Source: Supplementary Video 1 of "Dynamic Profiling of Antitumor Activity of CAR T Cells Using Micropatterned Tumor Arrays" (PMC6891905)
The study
The authors print adhesive spots on glass, let human multiple myeloma cells settle on them to form regular islands (about 185 µm spots, 500 µm apart) inside small microfluidic chambers, then add human CAR T cells and film both populations to test how T cells from different donors and with different CAR constructs behave.

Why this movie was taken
It is part of the basic time-lapse description of the assay. One field shows four tumor islands. Tumor cells constitutively express GFP (green); CAR T cells carry an mCherry reporter in the CAR construct (red). The tumor cells are probably RPMI 8226 (BCMA-positive) and the T cells probably anti-BCMA CAR T cells from a healthy donor; the video caption does not state the cell line, the construct, the donor or the effector-to-target ratio. Widefield fluorescence at 37 °C; printed clock 00:00 to 18:30 (hr:min), 38 frames, so about 30 min apart. Scale bar 50 µm.

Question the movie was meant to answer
What do the CAR T cells and the tumor cells do on and around each island over time, and when do any changes occur?

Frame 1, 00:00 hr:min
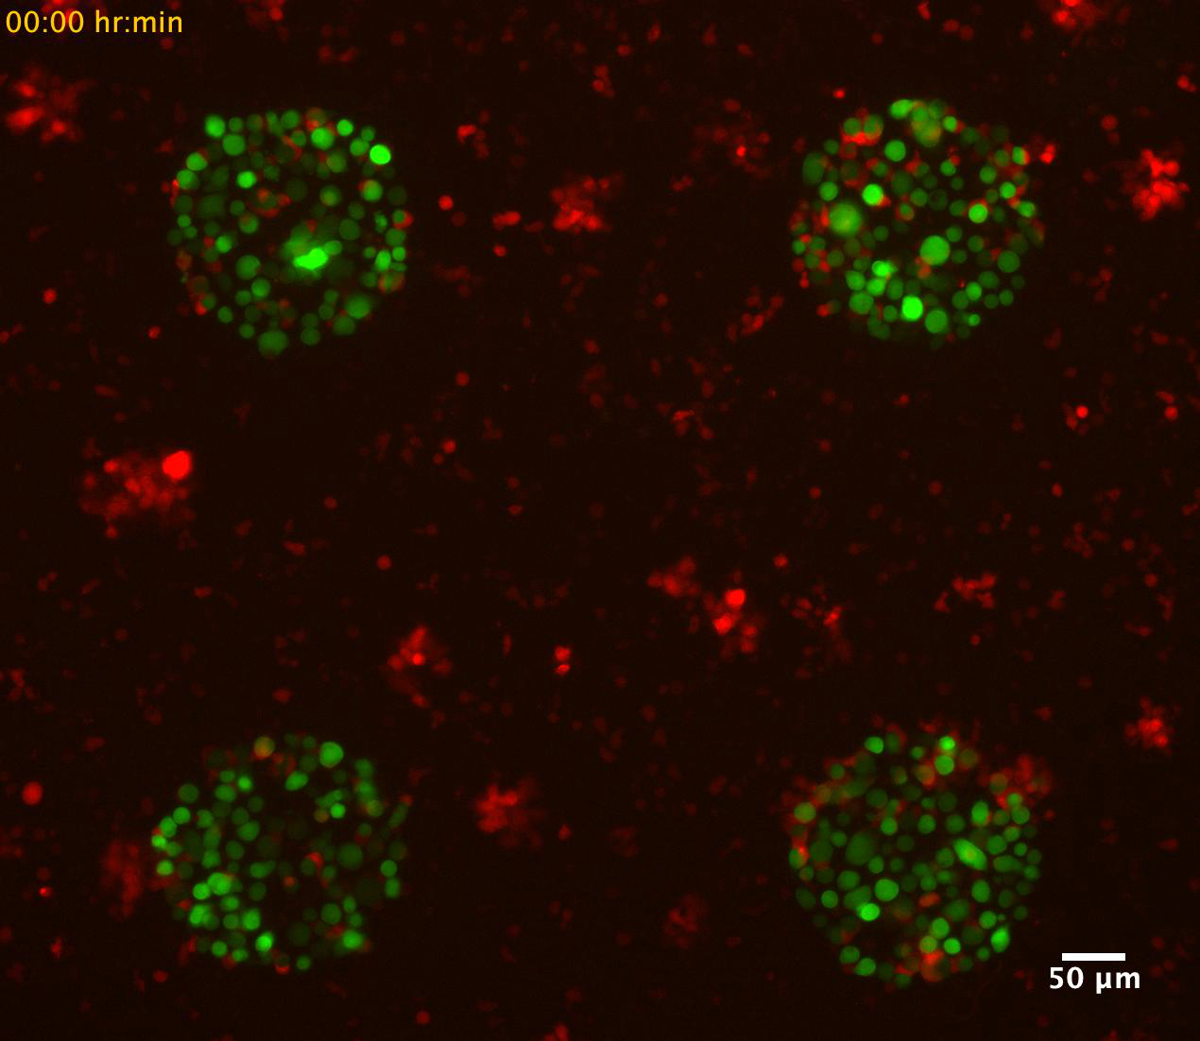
Each island is a patch of human myeloma cells, held on printed adhesive and filled with cytosolic GFP, so a tumor cell stays visible while its membrane is intact. The CAR T cells, marked by mCherry, must crawl across the surface between islands and find their targets by contact. If the CAR is anti-BCMA, as is likely, binding BCMA should trigger an immune synapse, with perforin and granzyme release, cytokine secretion and later T cell proliferation. In other killing assays, lysed targets lose GFP within minutes to hours. The movie asks when, and how evenly, this happens across four islands sharing one T cell pool.

At time zero the tumor is essentially intact: each island holds many round, separate GFP-filled cells out to its edge, with brightness differences that probably reflect uneven expression and stacking. T cells have already arrived, lying at the rims and wedged between tumor cells, more densely on some islands than others, so contact began before or as filming started. Many others are scattered singly between islands or gathered in loose clumps, perhaps left from expansion culture or settling. mCherry varies widely from cell to cell, suggesting uneven CAR expression. Contact alone does not show recognition, and no killing can be inferred yet.

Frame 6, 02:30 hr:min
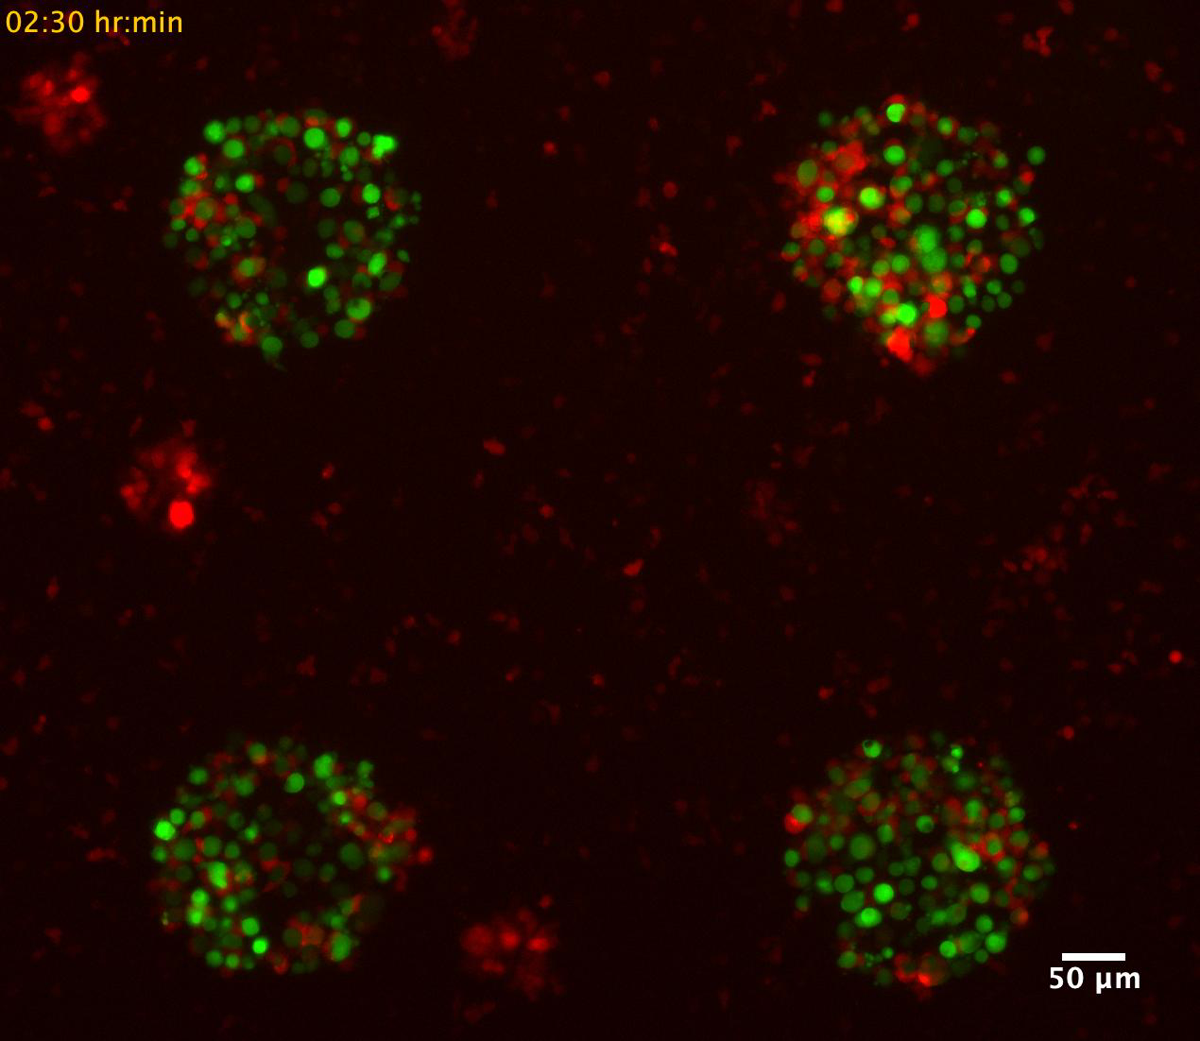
The CAR T cells are now collecting on the tumor, and they arrive in groups as well as singly. Loose clumps between islands gather into fewer, tighter clusters within the first hour. By 01:30, two dense mCherry masses lie against one side and the lower rim of the upper-right island, and over the next hour they spread among its tumor cells. The other islands gain T cells more modestly, while the ground between them empties. This revises my earlier idea that the clumps were just culture remnants: they are mobile and reorganize. Crawling, mutual adhesion and perhaps chemokine cues could drive this, but passive drift plus capture on BCMA-bearing cells could also contribute.

Most tumor cells still hold GFP, so there is no broad killing yet. In the upper-left island, a large, diffuse GFP-filled cell or out-of-focus group disappears from the center between 01:30 and 02:00, leaving a gap; lysis and detachment are both possible. GFP–mCherry overlap probably reflects stacked cells in widefield.

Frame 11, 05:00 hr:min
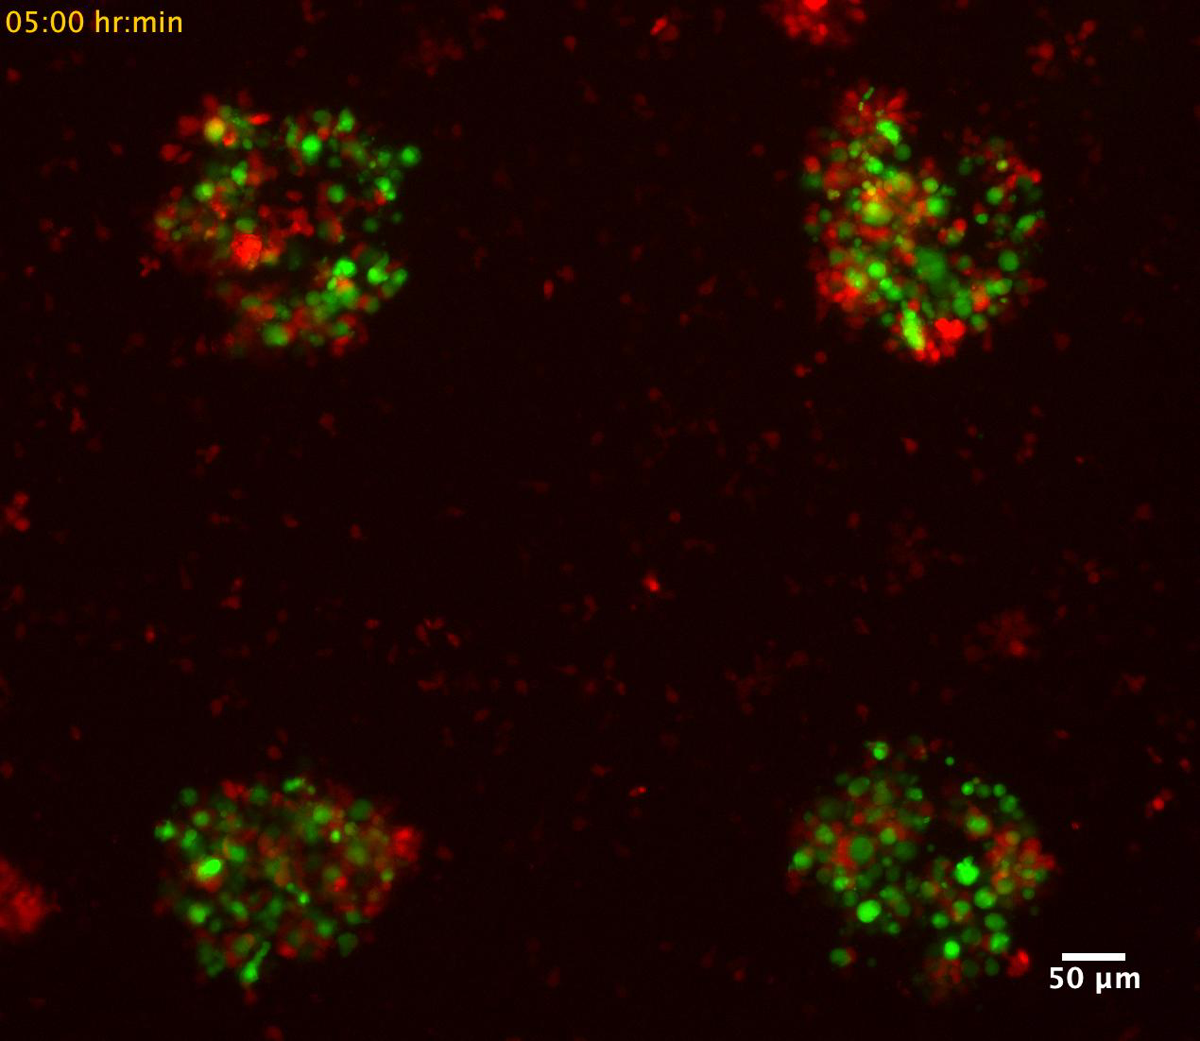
The CAR T cells are now reinforcing the islands in packets, and the tumor is beginning to be pulled apart. The cluster below the upper-left island is gone by 03:30, just as a similar mass with the same very bright spot appears on that island's lower rim. Another cluster vanishes near the lower-left island as its facing rim gains mCherry, and a third seems to join the upper-left island by 05:00. Over 100 µm in 30 minutes is fast but within known T cell crawling speeds. Their differing directions weaken my passive-drift explanation, though chemokine guidance is unproven.

From about 04:00, the islands lose their even outline. Clefts open in the upper-left and lower-right islands, then abruptly in the upper-right between 04:30 and 05:00, while the lower-left draws inward. Tumor cells crowd into mixed clumps with T cells, and some small or elongated GFP bodies appear. Adhesion and traction by T cells probably dislodge tumor cells; some lysis is plausible, but many still retain GFP.

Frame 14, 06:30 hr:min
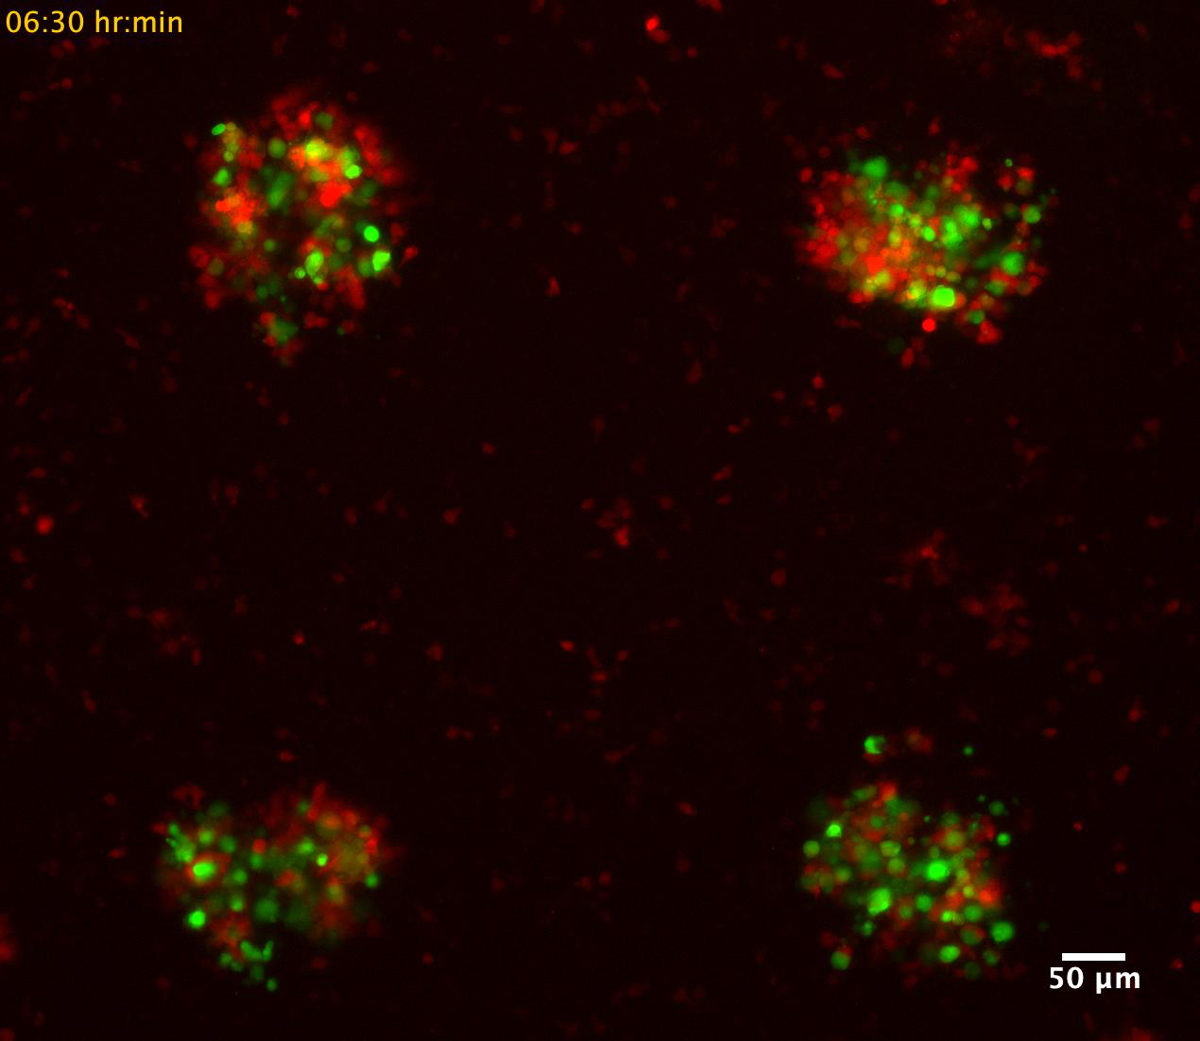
The T cells and myeloma cells are now condensing into compact mixed aggregates, so my earlier "pulled apart" needs correcting: the clefts were a step in rearrangement. The upper-right island's cleft has mostly closed by 05:30, leaving an upper lobe on a neck that is drawn in by 06:00, and the island shortens from roughly 220 to 155 µm by 06:30. The lower-right island also closes its gap, leaving a few GFP-positive stragglers outside, while the lower-left gathers into two lobes by 06:00. Adhesion between cells, probably including LFA-1–ICAM-1, and T cell actomyosin contraction seem to be overcoming the tumor cells' hold on the printed spot.

Recruitment in packets continues: a large T cell cluster appears above the upper-left island at 05:30 and is gone by 06:00, when that island's upper rim is packed with mCherry. Its T cell signal now matches the upper-right island's, and both carry over twice that of the lower two. Distinct GFP-filled cells become fewer on all four islands, but total GFP has fallen only about 10% on each since 05:00. Most of the apparent loss is therefore tumor cells stacking as the islands contract, with real killing probably just beginning and not confined to one island.

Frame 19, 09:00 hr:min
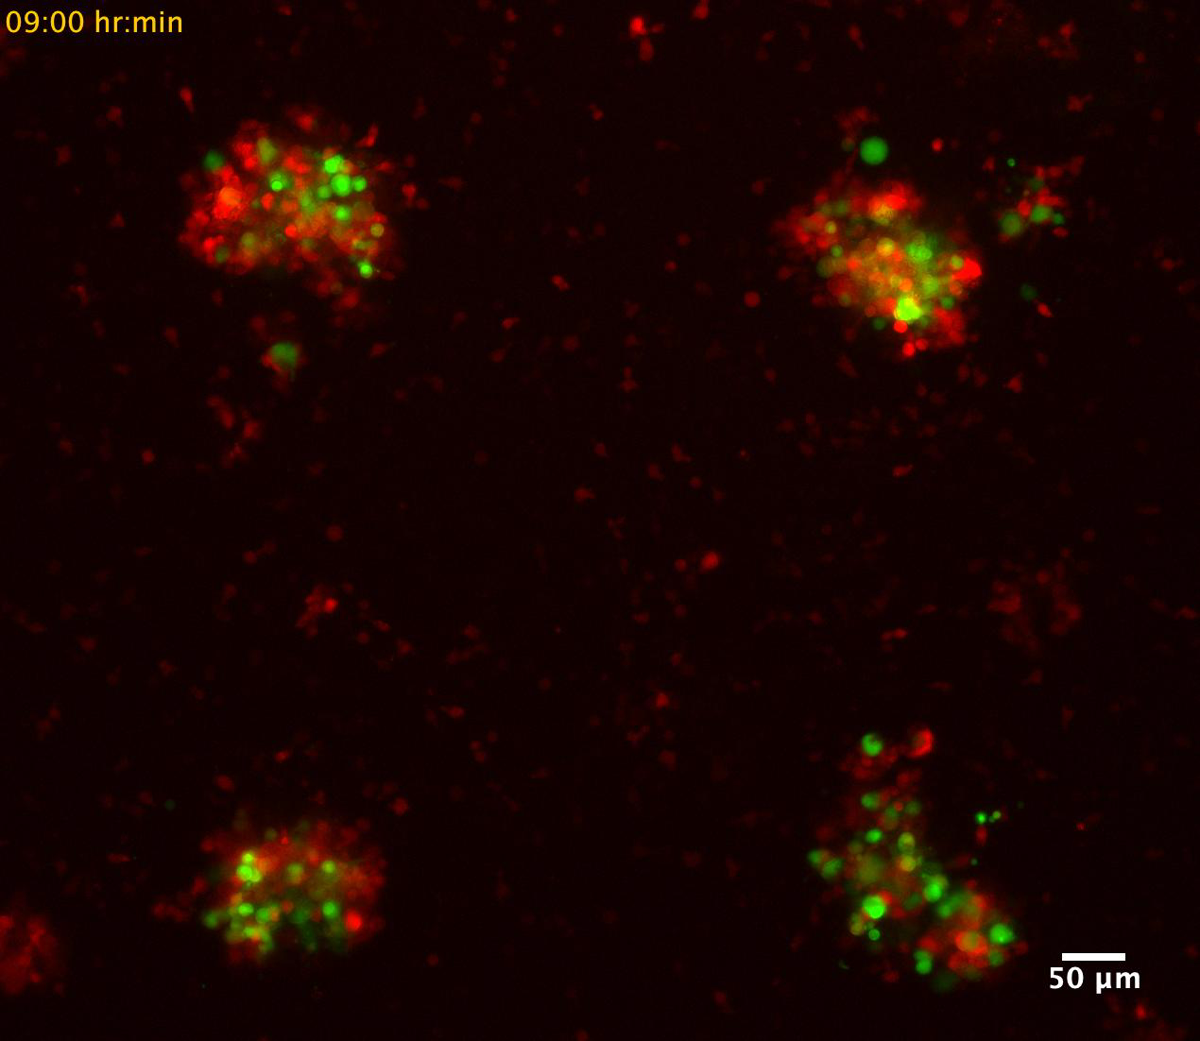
The tumor is now losing GFP on all four islands at once while the T cells contract them into mixed aggregates. Between 06:30 and 09:00 total GFP falls by about 30% on each island, although the upper two hold far more T cells than the lower two. An isolated tumor cell above the lower-right island does not dim over the same time, so bleaching is not the cause. Cumulative killing fits best, though shading by T cells and stacked neighbors probably adds to it as the masses thicken.

The upper-left aggregate rounds up and draws away from its lower tip between 07:30 and 08:30, leaving a GFP-positive cell with T cells still attached. The upper-right one shrinks inward, shedding a small mixed satellite. The lower-left island's two lobes persist until 08:30, then merge by 09:00. The lower-right island instead stretches into lobes joined by a narrower bridge, perhaps because T cells pull toward separate centers. By 09:00, small bright GFP bodies beside it resemble apoptotic fragments, while a large round GFP cell above the upper-right island since 08:30 could be swelling or simply out of focus.

Recruitment is not universal: a T cell cluster left of the lower-left island and a dimmer one between the two right-hand islands stay nearby without joining.

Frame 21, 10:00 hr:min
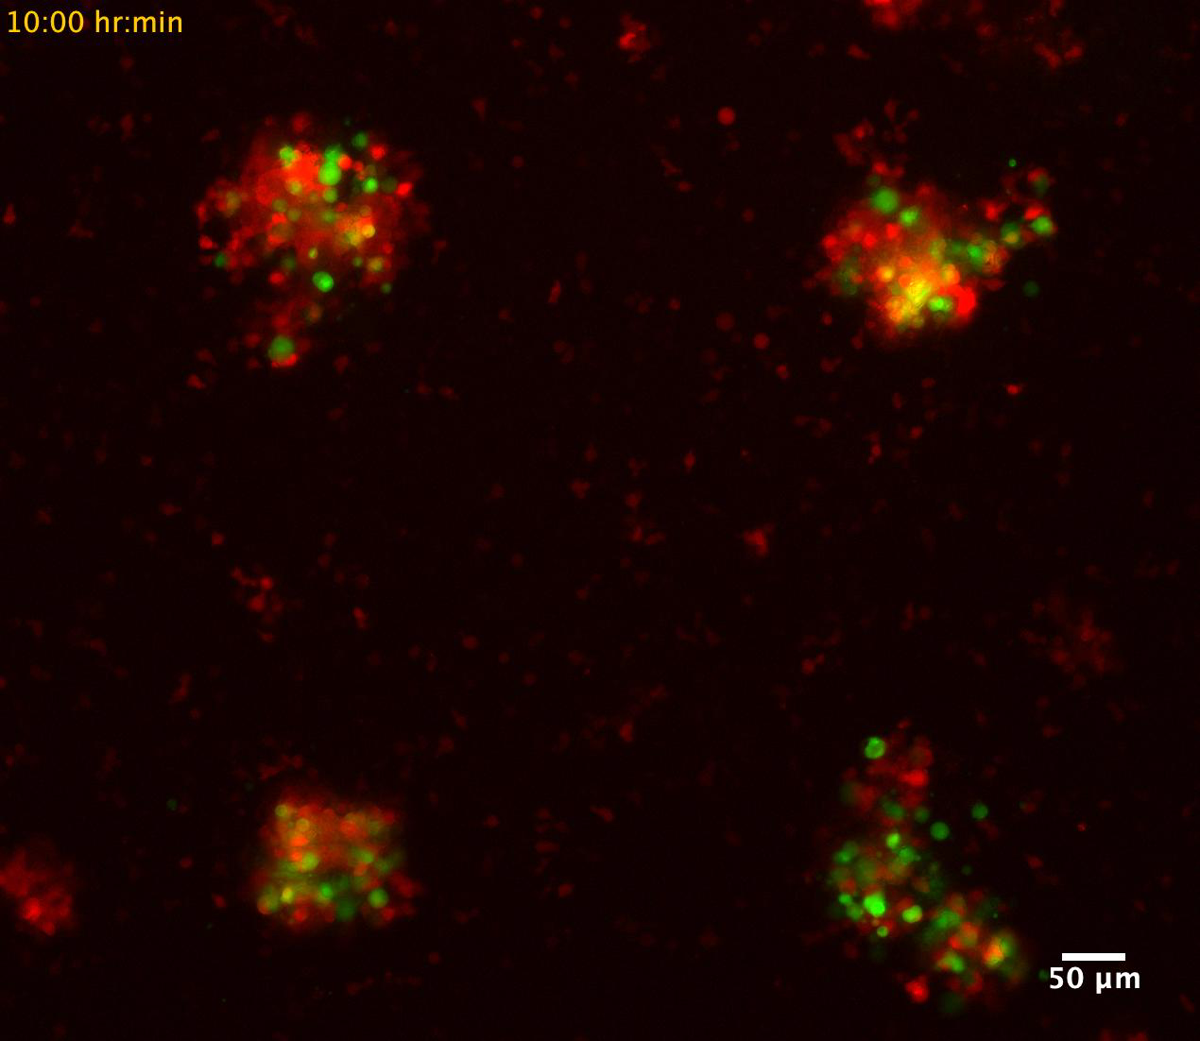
The mixed aggregates are now reclaiming tumor cells they seemed to have shed, so some of the margin detachment I described was temporary. T cells and tumor cells again link the isolated GFP-positive cell below the upper-left island to its aggregate. By 10:00 a chain of GFP-positive cells and T cells also joins the upper-right satellite to its parent. T cells gripping both sides probably act as adhesive, contractile links. Tumor loss proceeds beneath these rearrangements: total GFP falls a further 8–15% on every island in the hour since 09:00.

The large round GFP-filled cell above the upper-right island appears to be drawn into its upper rim still bright, which argues against imminent lysis.

The lower-left aggregate keeps its breadth until 09:30, then tightens from roughly 135 to 110 µm and shifts toward the field's center, suggesting weakened hold on its printed spot. Its brightest GFP cells fade into a more even signal; killing, stacking or defocus could explain this. The lower-right lobes stay loosely joined, with many round GFP-positive cells.

The T cell cluster beside the lower-left island still has not joined.

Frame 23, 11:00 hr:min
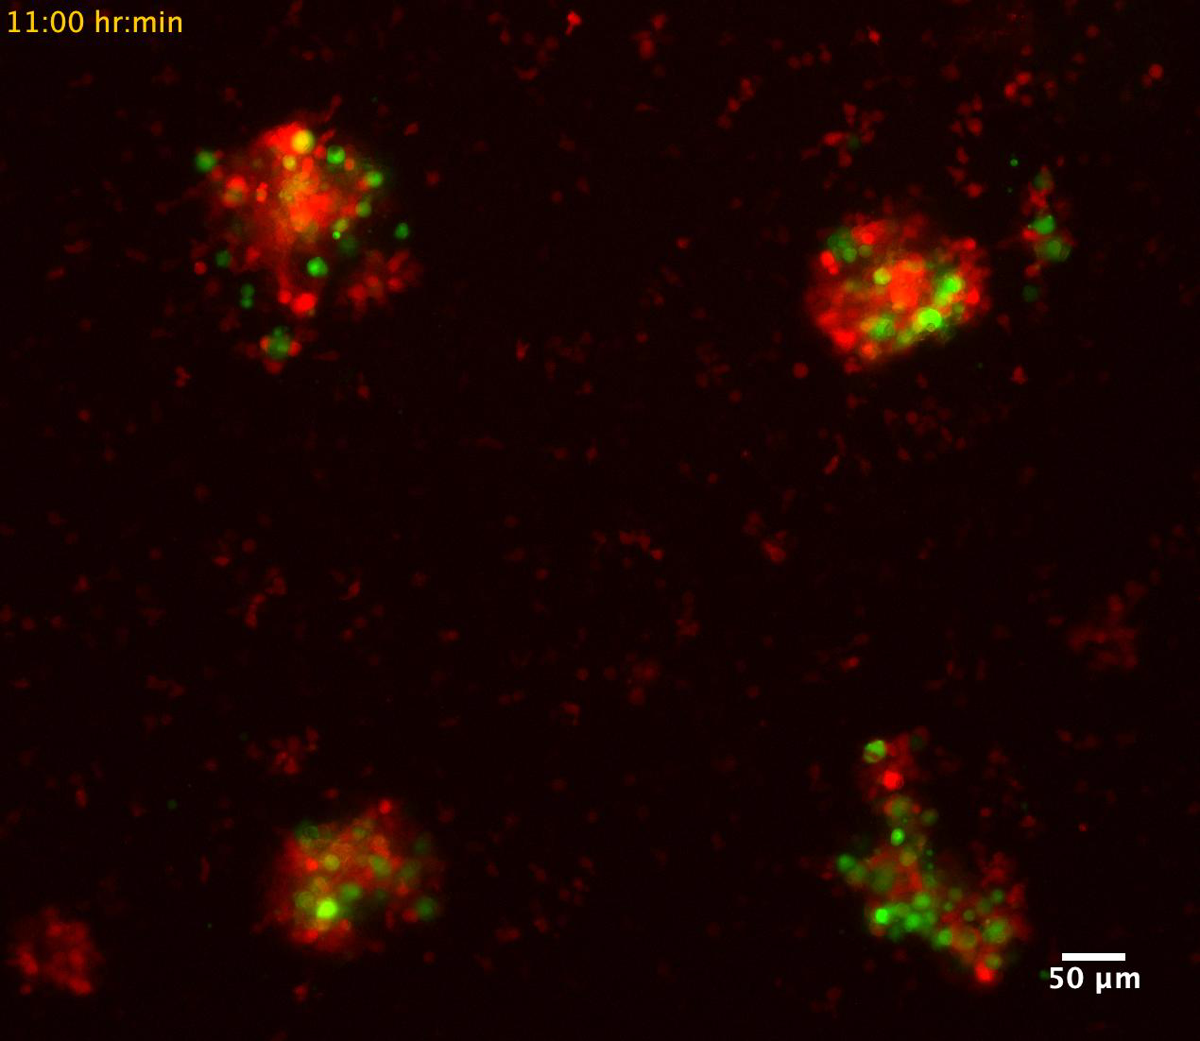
The T cell–tumor cell links are breaking and re-forming, so I was too quick to say the aggregates were reclaiming shed cells. The chain to the upper-right satellite is severed by 10:30, leaving GFP-positive cells gripped by T cells outside. The parent aggregate, briefly elongated, rounds into a compact mass by 11:00, probably because its own contraction exceeded the bridge's adhesion. Its bright zone of GFP–mCherry overlap resolves into separate GFP cells around a T cell-rich center; cells unstacking could explain this as well as killing.

In the upper-left aggregate, the remaining distinct GFP cells increasingly lie at the margin around a dense mCherry core. Preferential killing inside is possible, but overlying T cells may hide survivors.

The lower-right's two lower lobes merge between 10:30 and 11:00, with many GFP cells intact. The isolated tumor cell above them shows dark pockets but keeps its total GFP, so it has not ruptured. Total GFP falls a further 8–15% on each island within the hour. The lower-left aggregate shifts without tightening further. The T cell cluster beside it moves but still does not join.

